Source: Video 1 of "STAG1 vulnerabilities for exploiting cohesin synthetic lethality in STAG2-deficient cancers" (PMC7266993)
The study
The authors work on STAG1 and STAG2, two paralogous subunits of the cohesin complex, which holds sister chromatids together. They engineered human HCT 116 colon carcinoma cells so that both copies of the endogenous STAG1 gene carry an N-terminal GFP-AID degron tag. The cells also express TIR1, so adding auxin is designed to target the tagged STAG1 for proteasomal degradation.

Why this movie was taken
It follows living cells of the parental (STAG2 wild-type) line, GFP-AID-STAG1 clone 4, upon auxin addition; a companion movie shows a STAG2-mutant clone. Three panels show the same field: left, DNA (SiR-DNA, shown red); middle, GFP (tagged STAG1, shown green); right, differential interference contrast (DIC, grey). Frames are 15 min apart for 48 h, with elapsed time printed at top left (days:hours:minutes:seconds in the last frame). The exact moment of auxin addition relative to the first frame is not stated. No scale bar is visible in the frames shown.

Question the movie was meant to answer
What happens to the GFP signal, and to the division and survival of these cells, over two days after auxin addition?

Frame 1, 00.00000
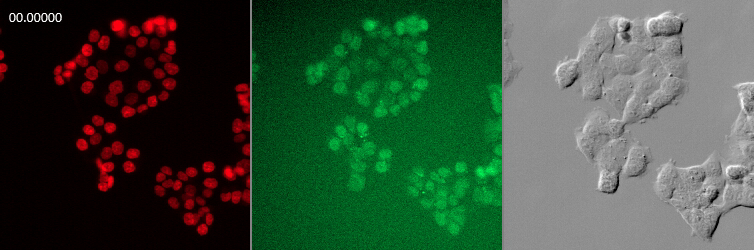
These HCT 116 carcinoma cells grow as flat epithelial islands with bare substrate between them, and their nuclei still contain tagged STAG1. The GFP signal fills the same rounded nuclei that SiR-DNA marks, as expected for a chromatin-bound cohesin subunit. It is only modestly above background, consistent with endogenous expression. Any auxin already present has therefore not yet cleared the protein.

Cohesin is known to hold sister chromatids together from S phase until anaphase and to fold interphase DNA into loops. Each complex carries either STAG1 or STAG2, and this parental line has both. Auxin should bridge the AID tag to TIR1, whose ubiquitin ligase marks STAG1 for the proteasome. The test is whether STAG2-cohesin alone can support division and survival; if it fails, cells should stall in mitosis, missegregate chromosomes or die.

For now the population looks healthy. Most nuclei are smooth, oval and finely textured, typical of interphase, and the cells are spread and tightly joined. A few rounded cells at the island edges have brighter DNA; they may be entering or leaving mitosis, piled up or dying, which one frame cannot settle. SiR-DNA brightness also varies between nuclei, probably through differences in dye uptake, DNA content and focal height.

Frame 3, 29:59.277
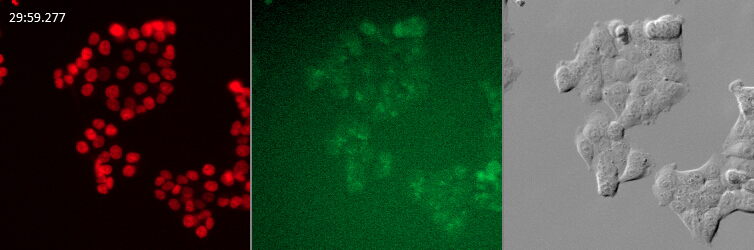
The cells are destroying their tagged STAG1 within half an hour. Nuclear GFP has already dropped sharply by 15 min, and by 30 min most flat nuclei no longer stand out from their cytoplasm, although SiR-DNA still marks them in place. The background dims too, so bleaching may contribute, but loss of nuclear contrast points to real depletion. This speed fits TIR1-driven proteasomal degradation, reported to take tens of minutes for many AID-tagged proteins; dilution by division would take far longer. Auxin was therefore probably acting at or soon after the first frame.

The remaining specks lie largely outside nuclei and are probably autofluorescent organelles. Thick, piled cells still glow, through residual STAG1, autofluorescence or stacked signal.

Nuclei and islands otherwise look unchanged, so losing STAG1 causes no immediate collapse. A compact, DNA-bright cell has appeared at one island's tip; it could be mitotic, dying or newly attached. Consequences for division need more time to show.

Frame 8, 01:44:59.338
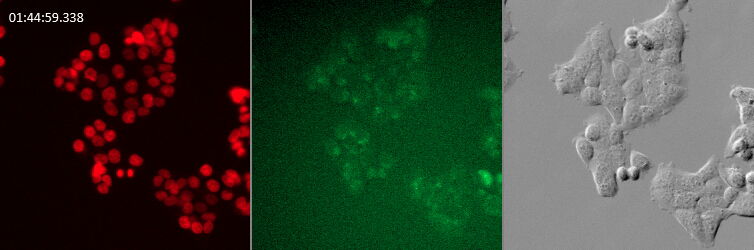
These cells can still complete mitosis soon after losing visible STAG1. At the edge of the small lower island, a flat cell rounds up by 01:14:59, and by 01:44:59 two adjoining daughters hold separate, compact DNA masses of similar size. Rounding to chromosome separation therefore takes roughly 30-45 min, with no obvious mitotic arrest; mitosis averages about 45 min across several human and mouse lines (PMC5077699).

STAG2-cohesin is probably holding the sister chromatids together. But this cell presumably replicated its DNA before STAG1 was lost, so its division tests whether cohesion is maintained, not whether STAG2 can establish it alone. Small segregation errors would also be missed here.

Most nuclei do not regain GFP contrast, so depletion is sustained. One cell in the right-hand island is a clear exception: it rounds up at about 59:59 and stays strongly GFP-bright. Rounding thickens it, but it was already far brighter than most nuclei by 15 min, so it probably degrades STAG1 poorly.

In the upper island, a rounded, DNA-bright cell becomes two unequal bright bodies, which could be a tilted division or a dying cell. The bright DNA at the other island's tip shows no clear division and remains unresolved. Most interphase nuclei are unchanged.

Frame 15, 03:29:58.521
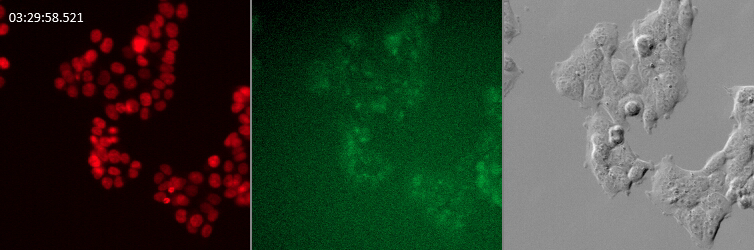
These cells keep entering and finishing mitosis two to three hours after visible STAG1 loss, several almost together. In the upper island, one nucleus coarsens as its chromatin condenses at 01:44:59, forms a narrow metaphase plate 15 min later and splits into two masses by 02:14:58. In the lower island another plate at 03:14:58 has separated into two similar masses by 03:29:58. Daughters from earlier divisions flatten back into the sheet as their DNA decondenses.

A tight plate needs sister chromatids held together against spindle pull, so the remaining cohesin, probably STAG2-containing, is maintaining enough cohesion. Most of these cells had probably finished S phase before depletion, so establishing cohesion without STAG1 remains untested.

Most nuclei stay GFP-low. In the right-hand island, however, the GFP-bright rounded cell gives way to neighbouring flat nuclei, probably its daughters, at least one of which holds about as much GFP contrast as a typical nucleus at the start. STAG1 degradation is therefore incomplete in a small minority.

The DNA-bright body in the upper island persists without a clear plate or clean split, making simple division less likely than piling or death. Small DNA-bright bodies in the right-hand island may be apoptotic fragments, but one cell cannot establish a STAG1 effect.

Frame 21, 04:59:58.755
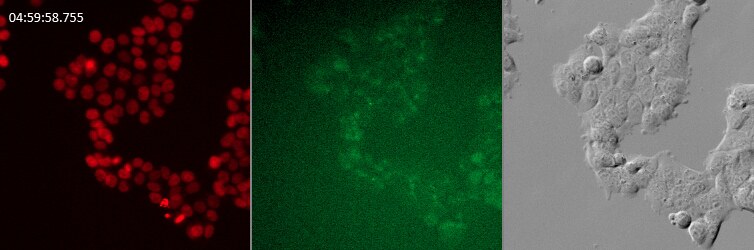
The cells keep dividing without visible nuclear STAG1, and freshly divided cells rejoin the sheet. The two daughters seen at 03:29:58 flatten over the next 45 min or so. In the lower island another cell rounds up with compact DNA at 04:29:59, has two similar, separate masses by 04:44:58, and its daughters move apart by 04:59:58. Cohesion is thus still being maintained and released on time, although these cells may have replicated before depletion. A newly rounded, DNA-bright cell in the upper island is probably entering mitosis.

The upper island's older DNA-bright body resolves into flat, ordinary-looking nuclei by about 04:29:59, so my earlier suggestion of death now looks wrong; rounded or piled cells, perhaps including daughters, have respread.

Active edges bring the lower and right-hand islands together, so motility and adhesion persist. In the right-hand island, bright DNA fragments beside a rounded, blebbed cell suggest apoptosis, but a neighbouring elongated DNA mass could be mitotic.

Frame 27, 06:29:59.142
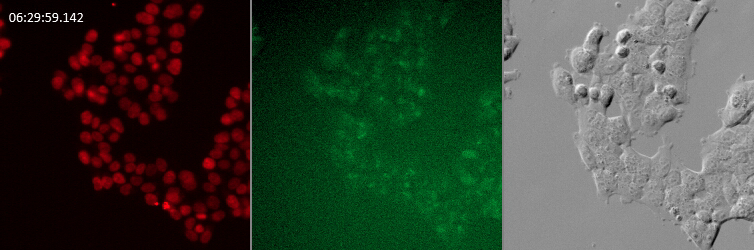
A cluster of neighbouring cells in the upper island now divides almost together, and none visibly stalls. The rounded cell seen at 04:59:58 has split by about 05:29:59. Several neighbours then round up: one has a bar-like metaphase plate at 05:44:59 and two separate masses at 05:59:59, while another condenses at 05:59:59, aligns by 06:14:59 and separates by 06:29:59. Such local synchrony probably reflects shared ancestry, since clonal neighbours often cycle together. As the cells round up, they retract and open gaps in the sheet.

These divisions are more informative than the earlier ones. If G2 lasts roughly three to four hours, as in many human lines, some of these cells were probably still in S phase when STAG1 disappeared, so STAG2-cohesin may have established part of their cohesion. Nuclei of the upper island stay GFP-low; only a few in the right-hand island still hold nuclear GFP.

In the right-hand island, the elongated DNA mass splits by 05:14:59 and its cell flattens, so that rounded cell was probably dividing rather than dying; the bright fragments beside it persist, consistent with apoptotic debris.

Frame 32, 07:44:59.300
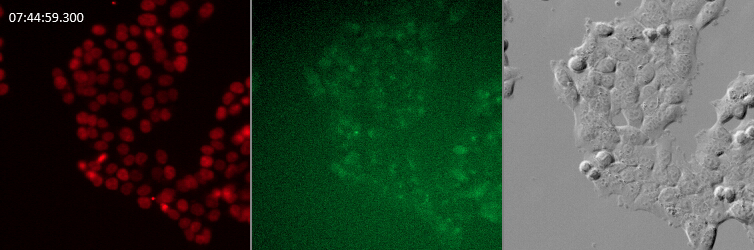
The cells complete the clustered mitoses and return to interphase while a new set divides, so more than seven hours without visible nuclear STAG1 has not blocked the cycle. The upper island's rounded daughters flatten largely by 06:59:59, and their compact DNA relaxes into pale, smooth nuclei, some in matched pairs. Paleness fits G1 DNA content and decondensation. As they respread, the gaps in the sheet close.

New divisions keep an ordinary pace. On the lower island's outer edge, a cell with condensing DNA at 06:59:59 is fully round by 07:14:58 and two daughters by 07:29:58; its neighbour then rounds and forms a bar-like metaphase plate by 07:44:59. Two cells in the right-hand island also split about 30-45 min after rounding.

These cells were more likely still replicating at depletion, strengthening the case that STAG2-cohesin can establish cohesion, although S-phase timing is inferred. Lagging chromosomes would escape this resolution. One rounded cell on the upper island's outer edge remains unresolved.

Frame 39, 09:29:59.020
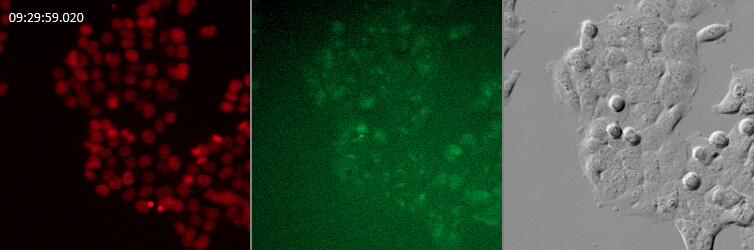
More than nine hours without visible nuclear STAG1 in most cells, they still align and separate their chromosomes, mostly at the earlier pace. The metaphase cell on the lower island's outer edge has split by 07:59:59, and its daughters then flatten. Mid-upper island, a nucleus condenses and its cell rounds by 07:59:59; two masses are apart by 08:29:59 and soon relax into small nuclei. Near the border of these two islands, another cell holds a tight plate at 09:14:57 and probably enters anaphase by 09:29:59. These cells were likelier still replicating at depletion, so STAG2-cohesin probably established some of their cohesion.

One upper-island cell is slower: rounded by 08:29:59, it still holds a single compact DNA mass an hour later. Delayed alignment or early death is possible, but one cell does not show a STAG1 effect.

The unresolved rounded cell at the upper island's outer edge largely flattens, arguing against lasting arrest. A few flat nuclei in the right-hand island still hold GFP, so the glow of some rounded cells there may be undegraded STAG1; elsewhere thickness or autofluorescence is enough to explain it.

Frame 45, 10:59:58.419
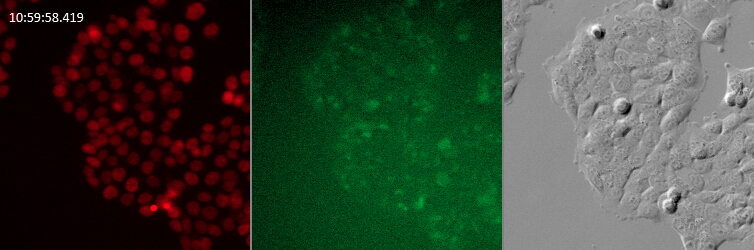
After about ten hours without visible nuclear STAG1 in most cells, they still separate their chromosomes at an ordinary pace. Along the right-hand island's free edge, one tight plate splits into two similar masses by 09:44:58, and another compact mass deeper in that island splits in the same interval. Their daughters decondense into small, paler oval nuclei by about 10:30 as the rounded cells flatten. In the small separate cell group, a cell rounds by 10:14:58 and holds two masses by 10:44:58. With typical S and G2 lengths, this cell was probably early or midway through replication at depletion, so much of its cohesion was likely established by STAG2-cohesin.

The slow upper-island cell has now stayed rounded for about 2.5 h without a clean split, so mitotic delay or early death is more likely than normal division. A second cell, at that island's outer edge, is round by 10:14:58 and still undivided 45 min later. Beside the old DNA fragments, another cell rounds by 10:29:58 and becomes several lobes by 10:59:58; blurred DNA cannot distinguish division from apoptosis. Such exceptions remain few. Most nuclei stay GFP-low, although a few flat ones in the right-hand island still hold GFP that matches their DNA.

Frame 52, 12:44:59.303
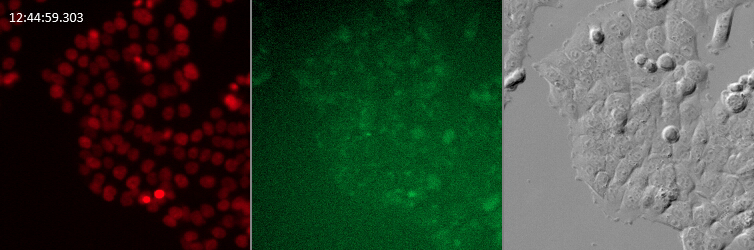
Cells dividing now probably replicated most or all of their genome without visible STAG1, assuming roughly 8 h of S phase and 3-4 h of G2, so STAG2-cohesin appears able to support both cohesion establishment and release. Beside the slow upper-island cell, a neighbour rounds by 11:29:58, is two daughters by 11:59:59 and has largely respread by 12:30. Higher in that island, a cell with compact DNA at 12:14:58 holds two masses by 12:44:59, and another cell has just rounded below it. GFP remains low in all but a few right-hand nuclei.

The slow cell loses its round shape only by 12:30-12:45, about four hours after rounding. It therefore was not permanently arrested, but whether it divided, slipped out of mitosis or was merely poorly attached is unclear. The cell at the upper island's outer edge is also still round, after about 2.5 h, with one compact, bright DNA mass and no visible split.

At the lower islands' border, the lobed cell becomes granular while its intensely bright, compact DNA bodies never decondense, favouring apoptosis over division. Such death remains rare here.

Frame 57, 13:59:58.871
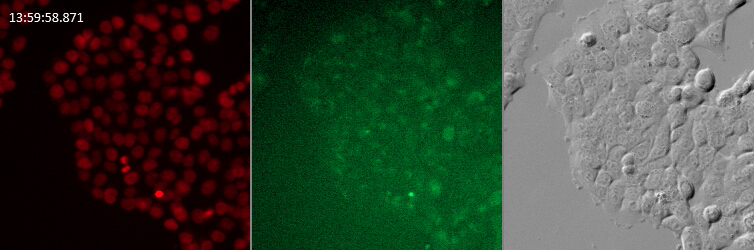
Chromosome segregation remains fast nearly 14 hours after visible STAG1 loss. A cell in the lower part of the sheet, still flat at 13:14:58, is round with a tight metaphase plate by 13:29:58. Its chromosomes have moved apart perpendicular to that plate by 13:44:59, into two similar masses that remain compact at 13:59:58. The rounded cell seen at 12:44:59 also splits by 12:59:58, and its daughters largely flatten over the next half hour. A neighbour rounds by 12:59:58 and becomes two by 13:14:58. With typical cycle timing, these cells probably replicated entirely after depletion, strengthening the case that STAG2-cohesin establishes cohesion without STAG1.

At the lower margin, another rounded cell with a bright, bar-like DNA mass is probably in metaphase. A large rounded cell nearer the upper free edge keeps a broad, undivided DNA mass, so its mitotic state is uncertain. The long-rounded cell at the upper left edge stays round until 13:44:59, about 3.5 h, then shrinks to a small lump; delay, slippage or poor attachment could each explain it.

The presumed apoptotic cell's smaller DNA body fades while the larger stays condensed, still favouring death. Its bright GFP-channel spot is probably autofluorescent debris. Most nuclei remain GFP-low, apart from a few on the right.

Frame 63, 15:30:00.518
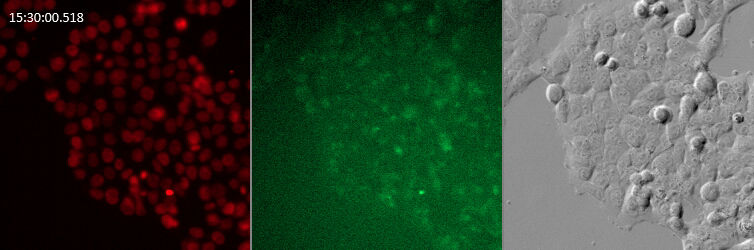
A wave of mitoses runs through the sheet more than 15 hours after visible STAG1 loss, so STAG2-cohesin keeps supporting repeated chromosome segregation. The anaphase pair seen at 13:59:58 flattens and its DNA relaxes by 14:29:59, and the suspected metaphase cell at the lower margin becomes two by 14:14:58. In the upper sheet a cell rounds by 14:59-15:14 and is two daughters by 15:30. A cell near the lower margin with one compact mass at 14:59:58 holds two by 15:14:58.

Beside the persistent apoptotic DNA body, two neighbours divide in quick succession. One is round at 14:14:58 and has split by 14:29:59, when the other has just rounded with a bar-like DNA mass; that makes three rounded bodies for one frame and four, each with its own DNA mass, by 14:44:59. Both therefore look like ordinary two-way divisions rather than a tripolar one. The first came from a nucleus that still held some GFP, so it does not test STAG1 loss.

The large, uncertain cell near the upper free edge probably divides by 14:44:59, when several smaller rounded cells replace it and its neighbour. The long-rounded cell at the upper left edge has flattened by 14:14:58. Most nuclei stay GFP-low.

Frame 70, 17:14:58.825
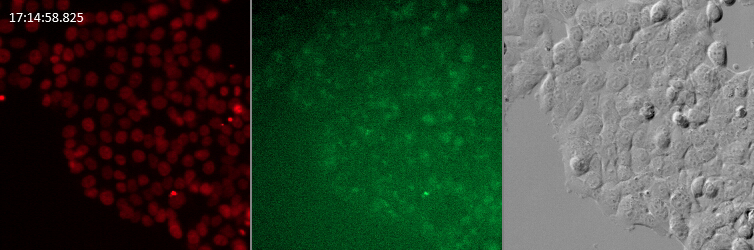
Mitoses continue at an ordinary pace more than 17 hours after visible STAG1 loss, with chromatid separation still clean where it can be resolved. Near the right side of the sheet, a bar-like DNA mass at 16:44:58 becomes two parallel masses by 16:59:58, which then relax and dim by 17:14:58. At the upper free edge, another cell is round at 16:29:59, divided by 16:44:58 and largely respread half an hour later. These cells probably replicated after depletion, so they again support STAG2-cohesin establishing and releasing cohesion.

Two adjoining DNA masses mid-sheet give rise to about four small masses by 15:59:58, probably through neighbouring divisions.

Several central rounded cells become lobed by 17:14:58, but their DNA is dim rather than condensed, favouring daughters respreading over death. The old apoptotic body shrinks and fragments, while tiny bright DNA fragments beside a shrunken, granular cell suggest another isolated death. Most nuclei remain GFP-low.

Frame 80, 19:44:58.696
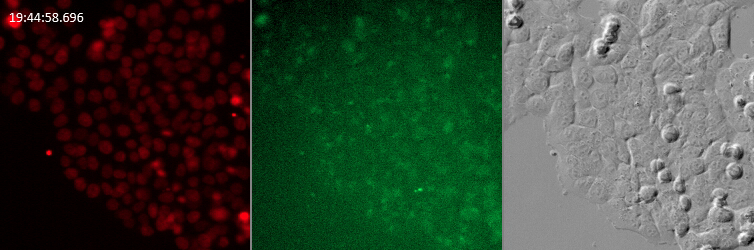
These cells keep aligning and separating chromosomes nearly 20 hours after visible STAG1 loss, so STAG2-cohesin still appears sufficient for timely mitosis. Mid-sheet, a bar-like metaphase plate at 17:44:58 becomes two masses in adjoining daughters by 17:59:58. A rounded cell on the free edge divides in the same interval, and one in the upper left arm of the sheet is round at 17:59:58 and two by 18:29:59. Few central cells are rounded at 18:59:58, then another group rounds up; one round at 19:14:58 is a pair by 19:44:58. Some dividing cells may be in their second mitosis since depletion, but lineages cannot be followed here.

The lobed central cells flatten, supporting respreading. The old apoptotic DNA body fades away while its GFP-channel speck persists, fitting autofluorescent debris. New deaths appear at the margins: a dark, granular cell in the upper left arm with very bright, compact DNA and a strong GFP-channel glow, and two persistent DNA-bright bodies at the right edge. That glow fits autofluorescence of a dying cell. A knobbly chain of rounded cells near the top has blurred DNA, so clustered division, piling or early death remain possible. Most nuclei remain GFP-low.

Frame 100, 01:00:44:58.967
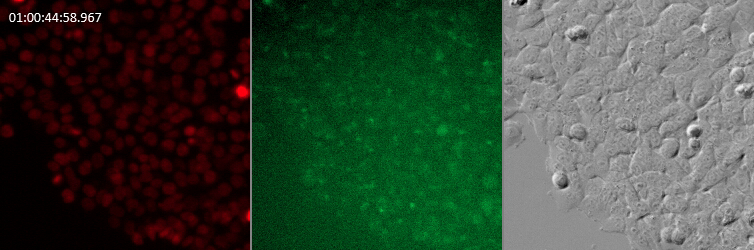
A full day after visible STAG1 loss, these cells still align and segregate their chromosomes, and rounded cells do not accumulate. With HCT 116 doubling times usually near 20 hours, many of these cells are probably in their second mitosis since depletion, which favours STAG2-cohesin supporting successive cycles, although lineages are untracked.

In the upper sheet, two neighbours have each become a pair of compact DNA masses by 21:29:58. Nearer the free edge, a rounded cell with a compact plate at 22:14:58 gives way to a pair by 22:59:59. Beside it, two adjoining nuclei are replaced by about four masses, more likely two simultaneous divisions than one multipolar one; small, ordinary nuclei follow. A new metaphase plate sits at the free edge now.

The knobbly chain near the top has flattened by 20:29:58, so clustered mitosis or piling now looks likelier than death. Loose DNA debris drifts off the free edge, but few new deaths appear. Most nuclei remain GFP-low. One rounded pair glows on the right where a flat nucleus already held faint GFP, so retained STAG1 is likelier there than thickness alone.

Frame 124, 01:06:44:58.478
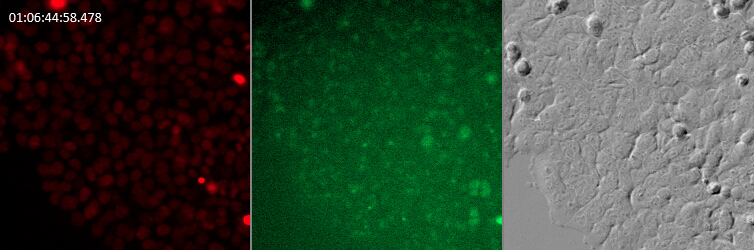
Some 30 hours after STAG1 depletion, the cells still divide in bursts and mostly return promptly to interphase, with no build-up of arrested cells. More than a dozen cells in the upper and middle sheet are rounded at 01:02:44, many paired or in chains, and nearly all have respread by 01:03:44. Another cluster, toward the right, forms by 01:05:44 and largely flattens within the hour. STAG2-cohesin therefore still appears sufficient, probably into second cycles.

One cell in the upper left of the sheet is an exception: round by 01:02:14, it is still round with compact, bright DNA more than four hours later. Mitotic delay or early death is possible, but one cell shows no STAG1 effect. A cell in the lower right probably dies: rounded with bright DNA at 01:03:44, it sheds a dense fragment by 01:05:44 and leaves a compact DNA sphere beside dark debris, suggesting apoptosis, perhaps from mitosis.

GFP stays low in most nuclei, but a few neighbours on the right carry nuclear GFP that matches their DNA even where the sheet is flat. Some moved in from the margin, and similar nuclei were present there within the first hours, so incomplete degradation is likelier than thickness. In other cohesin and condensin degron lines, cells with little of the auxin-receptor ligase keep the tagged protein (PMC8599953).

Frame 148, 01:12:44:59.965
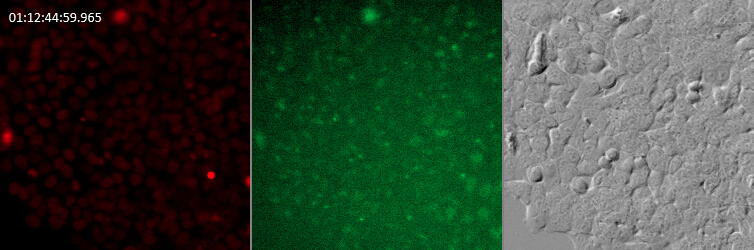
The sheet keeps proliferating about 36 hours after STAG1 depletion, with cells still passing through mitosis rather than stalling in it. Large, smooth rounded cells scattered mid-sheet at 01:08:45 have mostly given way to flat cells an hour later, when two parallel DNA bars in the lower sheet mark an anaphase. A bar-like plate is present near the lower margin at 01:10:45. About ten cells round up in chains in the upper sheet by 01:11:45, and most have respread by 01:12:45, leaving a raised ridge with dim, undivided-looking nuclei, probably from crowding. STAG2-cohesin thus still appears sufficient, though subtle missegregation would be missed.

The sheet advances into the remaining bare corner. Death stays sparse: the compact DNA sphere in the lower right persists without decondensing, as expected of an apoptotic remnant. The long-rounded cell in the upper left stays round until about 01:07:45, some five and a half hours, then turns granular as its DNA blurs, so its fate is unclear.

A few nuclei, mostly on the right, still hold GFP, somewhat more faintly than before, and no bright clone expands. Incomplete degradation therefore stays confined to a small minority and cannot account for the sheet's growth.

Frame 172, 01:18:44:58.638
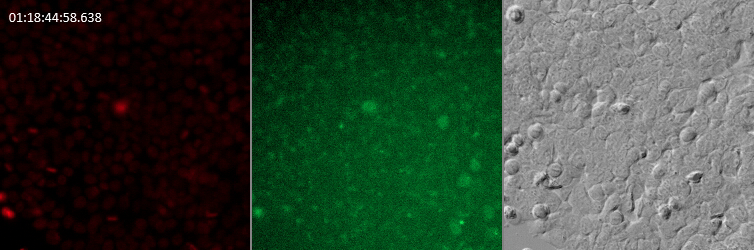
These cells keep dividing as the sheet becomes nearly confluent, close to 43 hours after visible STAG1 loss, and their metaphase plates still resolve quickly. In the lower left sheet, a bar-like plate at 01:16:44 is two parallel masses by 01:16:59, and another at 01:17:45 has separated by 01:17:59 and moved further apart by 01:18:14. Several new plates coexist at 01:18:44, including one close to the place of that last division; it belongs to another cell and is no sign of delay. Such compact plates, promptly released, imply that sister chromatids are still held together, probably by STAG2-cohesin. Rounded cells come and go rather than accumulate.

Death rises slightly but stays local. Two blurred, DNA-bright cells shift across the sheet, probably detached and dying above it; bright DNA bodies also collect with granular, rounded cells near the bare corner. The old apoptotic sphere shrinks and is gone by 01:16:14. Crowding or normal turnover could explain this without a STAG1 effect.

A few nuclei, mostly on the right, still hold GFP, about six of some two hundred, which fits incomplete degradation in a small minority, although autofluorescence is not excluded. Most nuclei stay GFP-low.

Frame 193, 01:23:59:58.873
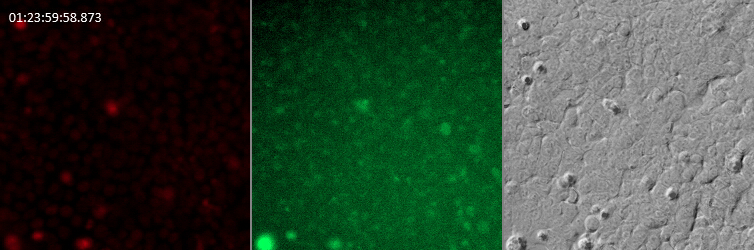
The cells close their last bare corner by about 01:22:29 and form a confluent sheet almost 48 hours after visible STAG1 loss, without arresting in mitosis. At least three of the plates seen at 01:18:44 have become paired masses by 01:18:59, so chromatid release is still prompt. The rounded cells near the closing corner also largely flatten. A late plate on the right separates into two masses by 01:21:59, and another small group rounds up at the lower right around 01:22:59 and mostly disperses within an hour. Clear plates become scarce after about 01:20, perhaps because crowding slows proliferation, although weaker SiR-DNA contrast could hide some. Together with the earlier divisions, this supports STAG2-cohesin sustaining division and survival.

Death remains limited, though DNA-bright bodies increase, many of them near the closing corner. They match small granular cells, probably dying cells lying above the sheet; the mid-sheet one hardly moves, so it is attached. An intensely GFP-bright, granular rounded cell appears in the closed corner, more likely autofluorescent and dying than regaining STAG1. Faint nuclear GFP persists in about seven of some two hundred nuclei without spreading, so incomplete degradation stays confined to a small minority.

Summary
Cohesin holds sister chromatids together from S phase to anaphase, and these cells carry it in STAG1 and STAG2 forms. At the start, tagged STAG1 fills the nuclei. Its median nuclear contrast falls by about 60% in 15 min and 80% in 30 min, fitting TIR1-driven proteasomal degradation, with some bleaching possible. A few nuclei, mostly in the right-hand island, never lose it. In the rest, STAG2-cohesin probably carries cohesion alone. Cells still round up, form tight metaphase plates and separate two similar DNA masses, often 30-45 min after rounding, and their daughters respread and decondense. Divisions before about 6 h mostly test cohesion maintenance. Those after about 12 h probably followed replication without visible STAG1, and many after 24 h may be second divisions, though lineages are untracked. Mitoses come in local bursts, and rounded cells do not build up while the nuclei in the field roughly double by 20 h. The islands merge into a sheet that is confluent by 48 h. Plates then become scarce, probably through crowding, although weakening SiR-DNA contrast could hide some. Deaths stay sparse, rising late to about nine condensed bodies among some two hundred nuclei.

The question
Nuclear STAG1 signal falls within 15-30 min of the first frame and stays low in most cells for 48 h, while these STAG2 wild-type cells keep dividing and mostly survive. The movie answers this clearly for the population. The frames at 0 and 06:29:59 bracket the loss; divisions at 13:29-13:44, 16:44-16:59 and 01:17:45-01:17:59 and the confluent sheet at 01:23:59 show continued proliferation. The STAG2-mutant companion makes the contrast: there, rounded cells increase four- to five-fold by 12-16 h, and granular debris follows. Together they support compensation by STAG2, as siRNA and CRISPR work in HCT 116 found (PMC5531830). The movie only partly answers whether STAG1 is fully dispensable: residual protein below detection, subtle missegregation and small delays would be missed, and it has no untreated control.

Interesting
1. Neighbouring cells enter mitosis together, for example around 05:45-06:30 and 01:02:44. Shared ancestry is likely, but local signalling could contribute. I am fairly confident of the clustering, less of its cause. Lineage tracking, with spatial statistics against shuffled division times, would separate them.

2. A small minority of nuclei keeps GFP throughout, from a bright right-hand cell within the first hour to about seven of some two hundred nuclei at 48 h, without taking over the sheet. The signal matches the DNA in flat cells, so undegraded STAG1 is likelier than thickness. Low TIR1 is a plausible cause: in other cohesin and condensin degron lines, cells with a silenced auxin receptor kept the tagged protein (PMC8599953). I am fairly confident of the retention, not of the cause. TIR1 and anti-STAG1 staining and imaging of untagged cells would test this.

3. A few cells stayed rounded for hours while most divided within one: one upper-island cell (08:30 to 12:30-12:45), one at the upper edge (about 10:15 to 13:45) and one in the upper left of the later sheet (about 01:02 to 01:07:45). They could have met a checkpoint delay, slipped out of mitosis, attached poorly or begun to die. The persistence is clear, the cause is not, and so few cells show no STAG1 effect. Timing many mitoses with and without auxin, using H2B and kinetochore markers, would tell.

